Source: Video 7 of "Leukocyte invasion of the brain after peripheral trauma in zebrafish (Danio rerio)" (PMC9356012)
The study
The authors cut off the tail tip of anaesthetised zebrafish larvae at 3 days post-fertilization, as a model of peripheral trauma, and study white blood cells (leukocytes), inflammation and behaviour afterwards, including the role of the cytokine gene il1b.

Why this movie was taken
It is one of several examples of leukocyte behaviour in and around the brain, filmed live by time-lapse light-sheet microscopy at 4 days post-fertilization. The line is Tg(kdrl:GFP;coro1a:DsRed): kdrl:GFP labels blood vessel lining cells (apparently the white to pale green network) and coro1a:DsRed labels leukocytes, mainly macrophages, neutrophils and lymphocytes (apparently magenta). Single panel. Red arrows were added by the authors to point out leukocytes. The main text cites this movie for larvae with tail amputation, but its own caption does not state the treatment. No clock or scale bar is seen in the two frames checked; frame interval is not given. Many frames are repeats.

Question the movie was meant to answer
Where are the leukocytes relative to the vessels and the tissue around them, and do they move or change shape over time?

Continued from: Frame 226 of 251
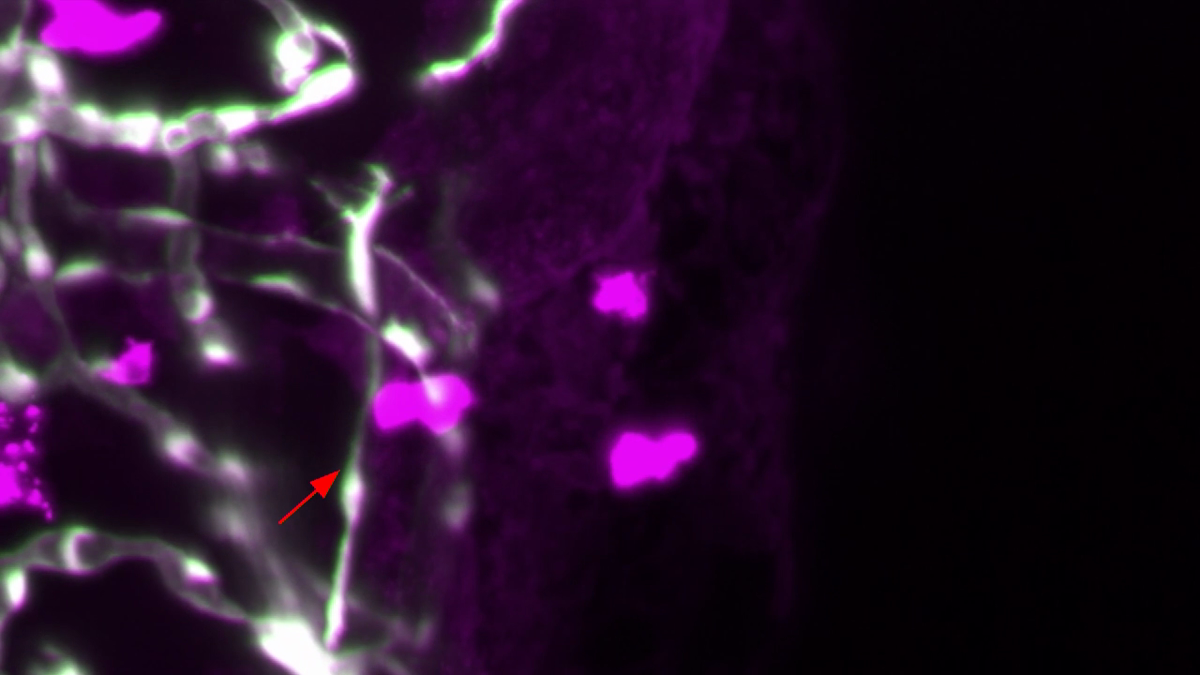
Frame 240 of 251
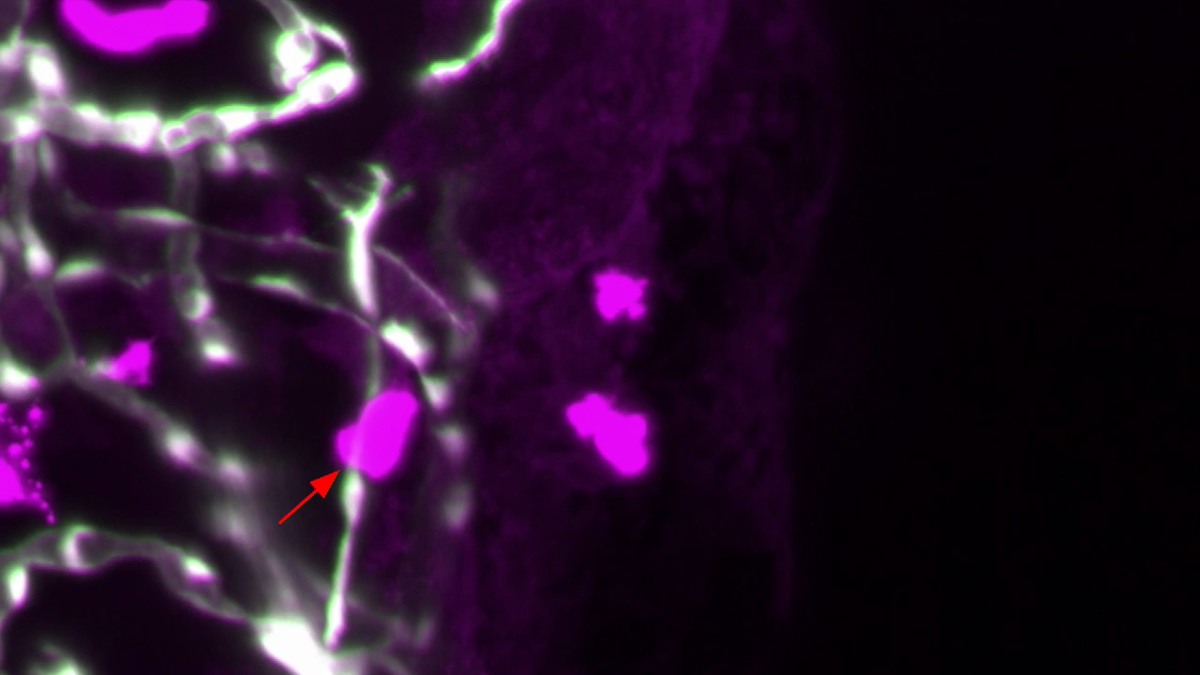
The formerly arrowed leukocyte leaves the thin vessel strand and starts crossing the straight one, in two steps separated by a held time point. Its front first swells and turns along the straight vessel while a narrow tail stays on the strand. The tail then releases, and a small lobe appears beyond the straight vessel. Front spreading with late rear release is typical of amoeboid crawling; the tail may have adhered briefly. The strand and its swelling re-emerge intact, strengthening the case that the cell passed over or under that vessel. A faint kdrl:GFP line through the cell suggests the same at the straight vessel, though wall crossing is not excluded.

The outer-margin leukocyte splits its front into two lobes, then extends the inner one toward the vessels and pulls in its rear. The branched cell stays anchored, briefly budding a knob before becoming star-shaped. The large leukocyte beyond the upper vessel glides along it and bends into a crescent, so its curled tip did not mean departure.

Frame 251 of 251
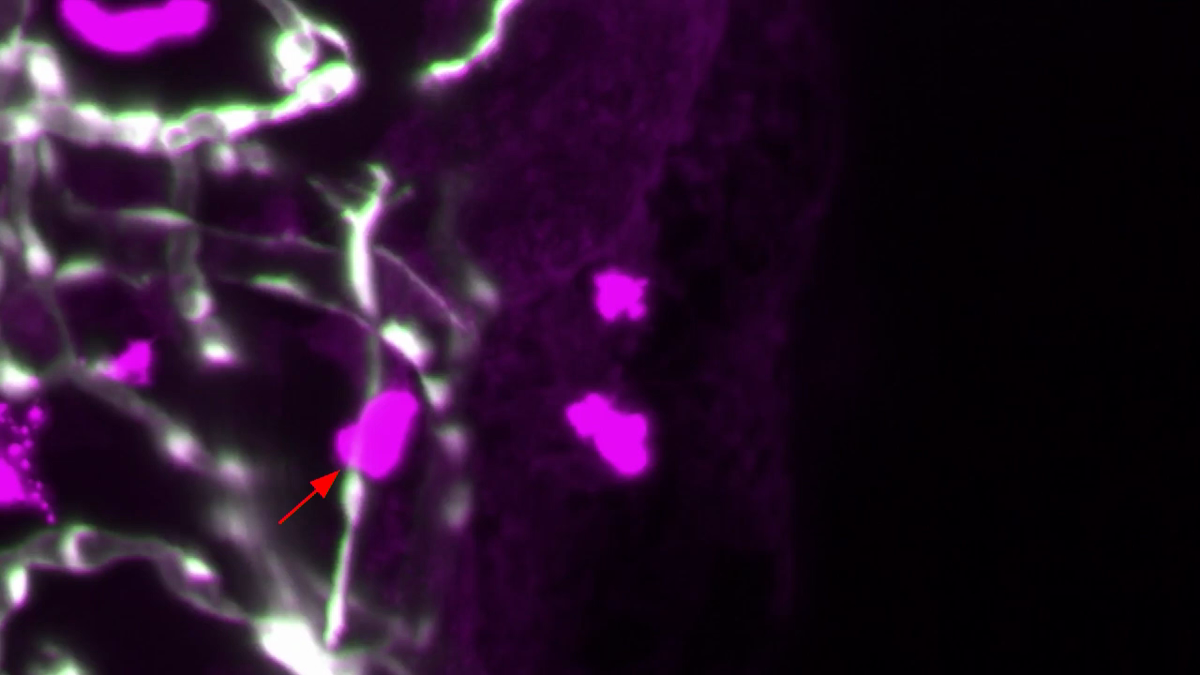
The leukocytes make no visible progress over this interval. The arrowed cell keeps its small lobe beyond the straight vessel, and the branched cell, the two-lobed outer-margin cell, the crescent and the cluster's granules hold their exact outlines. This is again most likely one time point held on screen, so the movie ends with the crossing unfinished, not with a cell shown to have stopped.

The held view shows kdrl:GFP-positive endothelium entering the cell's upper edge and leaving its lower edge on one line, with a faint trace between, while most of the cell still lies on the outer side. The trace is about a quarter to a third dimmer than that stretch of vessel was before the cell arrived, so the cell may be shading or pressing on the wall. An unbroken vessel, with the cell far wider than it, favours a leukocyte draped over or under the wall, but without depth information passage through it is not excluded. The lobe has reached the avascular space beyond, yet whether the cell would enter deeper brain tissue, or whether tail injury drives this, cannot be told from this larva alone.

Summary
Leukocytes here survey tissue in two ways: some crawl through it, probably by actin-driven protrusion and rear contraction, while others probe from nearly fixed positions. Frame numbers stand in for time: the interval is unknown, and the 251 frames hold only 21 distinct time points.

From frames 1 to 65, the arrowed DsRed-positive leukocyte unfolds from a hook into a teardrop and crawls past a branched neighbour toward the kdrl:GFP-positive vessels. It turns beside them around frame 90, apparently touching that neighbour until they separate by frame 114. It reaches the vessel border by frame 140 and slows there, from about a quarter of its length or more per time point to about a tenth or less (153–190). It then straddles a thin vessel strand by 190, abuts a straighter vessel by 226 and overlaps it by 240–251, with a small lobe beyond. Both vessels remain continuous.

The branched cell remodels its processes while staying in place. The leukocyte between the vessels sends a process to an oblique vessel (40–114), then draws its body against it by 165 and stays. Another leukocyte appears at the outer margin by frame 90, crawls inward by 140, pauses, and resumes from 178. A large leukocyte enters beyond the upper vessel by 140 and bends into a crescent by 240. Supplementary Video 6 shows the same vessels and time points, and there this cell comes from among vessels nearer the midline.

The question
This movie answers partly. Leukocytes clearly move and change shape: the arrowed cell travels from the outer tissue to the vessels (frames 1, 65, 126, 190, 251), the outer-margin cell moves inward (126, 190, 251), and the cell between the vessels shifts onto one of them (40, 114, 165), while the branched cell reshapes in place.

Their position is less certain. The arrowed cell starts outside the labelled vessels and later overlaps two of them. Intact vessels narrower than the cell (190–251) favour passage over or under them, but depth is missing, so wall crossing remains unproven. The authors caption the movie as leukocytes migrating from peripheral tissue into the brain; the path in projection fits that, but no brain boundary is labelled. Without stated treatment or a matched control, the movie cannot show an effect of tail injury or il1b.

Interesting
The arrowed leukocyte crosses the thin strand instead of following it (frames 190–240). Vessels may be obstacles or brief footholds, not tracks, and its slowing at the border fits either. I am fairly sure of the path in projection, but not of contact. Three-dimensional imaging with a membrane marker and a dye-filled lumen would test this.

A second leukocyte crawls inward from the outer margin (140–251). A shared chemoattractant or tissue path could guide both, but two cells may coincide by chance; confidence is low. Tracking many cells in injured and uninjured larvae, with and without il1b or chemokine signalling, would test it.

The branched cell stays anchored while its mobile neighbour passes and seems to touch it (90–114), and the cell between the vessels moves only after its process has reached a vessel. These may be resident macrophages beside a motile neutrophil or macrophage. The differences in behaviour are clear, but identities are guesses because coro1a:DsRed marks several leukocyte types. Combining mpeg1 and mpx reporters would identify them, and high-resolution membrane imaging would test contact.

